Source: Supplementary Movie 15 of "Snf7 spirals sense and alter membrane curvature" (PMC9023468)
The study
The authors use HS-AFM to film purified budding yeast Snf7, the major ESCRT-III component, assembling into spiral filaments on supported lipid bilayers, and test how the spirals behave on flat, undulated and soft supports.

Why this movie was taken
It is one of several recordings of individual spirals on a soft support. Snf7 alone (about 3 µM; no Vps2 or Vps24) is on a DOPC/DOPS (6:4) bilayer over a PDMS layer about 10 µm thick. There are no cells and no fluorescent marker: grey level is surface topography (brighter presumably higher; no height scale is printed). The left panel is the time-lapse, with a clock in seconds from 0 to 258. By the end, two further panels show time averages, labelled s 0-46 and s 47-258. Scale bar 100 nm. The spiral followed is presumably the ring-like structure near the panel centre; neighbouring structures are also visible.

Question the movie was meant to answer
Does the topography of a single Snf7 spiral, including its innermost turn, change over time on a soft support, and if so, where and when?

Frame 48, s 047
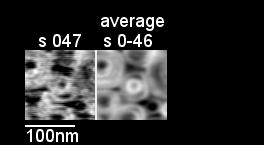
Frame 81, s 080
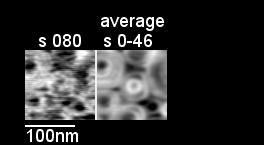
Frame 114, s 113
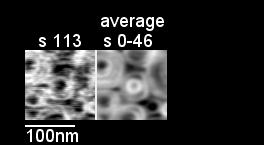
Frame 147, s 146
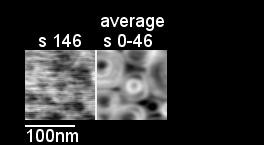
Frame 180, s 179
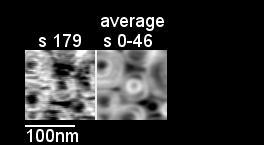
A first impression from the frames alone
Filament-length puzzle: the later rim is too wide to be the old ring simply opened. Seen: the raised ring's crest is about 20 nm across, while the later rim's crest is about 30-36 nm, with a seemingly closed turn at 168 s. Arithmetic: a single 20 nm circle has about 63 nm of contour, and a 33 nm circle needs about 104 nm, so one opened turn would cover only about 60% of the new rim. Inference: either filament was fed in from the outer turns or by new subunits, or the rim is a second turn that the raised ring had hidden or merged with, or the old turn lies unresolved inside the pit. This gives a way to separate opening, tilting and filament loss.

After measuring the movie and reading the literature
Wider rim probably uncovered, not newly built
In one Snf7 protein spiral, the raised inner ring drops into a pit and a wider rim is left around it; the surface at that rim is lower on average than before, so the rim is more likely an uncovered part of the old structure than added filament, though this single recording cannot prove it.

What cannot be tested comes first: no strand at the later rim's radius is resolved before the switch, filament identity cannot be followed, and this is one spiral and one event with uncalibrated grey levels.

The widening itself is real. The raised ring's crest is 20.5 nm across and the later rim's 34.5 nm, or 36 nm with a common centre. One 20 nm turn could not encircle that rim, so the first reader's arithmetic is right. The rim is, however, less complete than described. For two minutes its sector coverage (13, 7 and 12 of 24) is within the range of random centres; only at 160-199 s does it reach 19 of 24. Until 119 s the profile is mainly a plateau running into an outer turn, about 52 nm across, that was already visible before the switch.

Did the rim have to be built? Probably not. The change is a disc-shaped loss of half-radius 13.6 nm with no added ring at 14-18 nm radius, and at 16 nm the surface is lower in 11 of 12 sectors. Against this, at 22 nm it is higher in 8 of 12 sectors, 4 of 12 post-switch windows have rim heights overlapping the pre-switch range, and the angular cross-validation predicts crests at 33 and 50 nm where one at 36 nm is seen. Movie 14's disc predicts 29 nm. Disc subtraction is therefore a fair description, not a proof.

The intermediate radius might be a second strand hidden under the raised ring. The paper reports double-stranded Snf7 filaments, and tip models with strands at 10 and 16 nm radius give both diameters in 3 of 4 settings. A blurred single strand fits the shoulder nearly as well. Seen: the widening and the loss of height. Untested: strand number, mechanism, filament feeding.

Other movies help little. In Movie 13 the inner ring vanishes and the existing 46 nm crest remains at 46.5 nm, which is uncovering without an intermediate rim. Movie 17, with Vps2/Vps24, goes from 23.5 to 29 nm. Movie 14 was not measurable.

The source paper plots the diameter rise for this movie (Fig. 8c) and, for the Vps2/Vps24 events it calls similar, explains widening as the inner turn leaving while the next keeps its height. Fig. 6e shows raised spirals collapsing into plane. The puzzle's main answer is thus in print. What remains is a length argument and a weak hint of late rim sharpening (post hoc p = 0.048), which keeps filament feeding at about 20%.

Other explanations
(a) Filament fed outward or added, forming a turn at r 17: about 20%. For: rim coverage rises to 19 of 24 sectors and rim contrast rises in s168-191 (0.16 +/- 0.04 against about 0; post hoc block-permutation p = 0.048); r 20-24 is about 0.4 SD higher just after the switch; at r 22 the surface is higher afterwards in 8 of 12 sectors. Against: no mean gain at r 14-18; r 20-24 already ranged -0.2 to 0.43 between 12-s windows before the switch; no intermediate rim in Movie 13.
(b) Old single turn opened to about 33 nm: under 5%. It would cover 60%, against 19 of 24 sectors (79%) late; early coverage (13, 7, 12 of 24) does not exclude it for s47-159, but those counts are at chance level.
(c) One tilted strand or a tip effect: about 10%. In the models, sinking or tilting one strand kept its crest at 20-21 nm or erased it; a blunter tip is not excluded.
(d) Old turn unresolved inside the pit: compatible with the best explanation; no inner crest is seen (0 of 24 sectors at r 7-13, s47-199).
(e) Drift, centring or display scaling: about 5%. Drift 2.6 nm, saturation 0.4%, off-ring surroundings changed 0.1 SD or less, apart from columns crossing the ring (-0.12). Centre choice moves the post crest only from 34.5 to 36 nm.

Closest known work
PMC9023468 (source; opened) is nearest: same event, diameter rise plotted, subsequent-turn explanation given. Left as new: only the length argument and the untested idea of a hidden strand. PMC6806514 (opened, passages): simulated flat-spiral-to-helix buckling with inner arms pushed down; no AFM rim. PMC11919738 (opened, passages): Vipp1 spirals form protruding central rings filmed by fast AFM; other protein, upward rather than a pit. PMC4073282 (opened, passages): conical ESCRT-III spirals in cells; static. PMC4720517 (abstract opening only): Snf7 filament structure. Searches did not return the original loaded-spring HS-AFM paper; not checked.

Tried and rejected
New material at the rim: no mean gain at r 14-18, but r 22 rose in 8 of 12 sectors. 'Lower in every sector', in my first version, held only with separate centres; corrected to 11 of 12 at r 16. Movie 14 as a match for disc radius: withdrawn, since its re-alignment and centring failed and its disc predicts the wrong crest. Line-flattening: rows crossing the ring shifted by 0.05 SD or less relative to others. Strand resolution standard in the top-left neighbour: failed, one broad crest. Movie 13 sigmoid fit poor (rms 0.18); profile read directly.

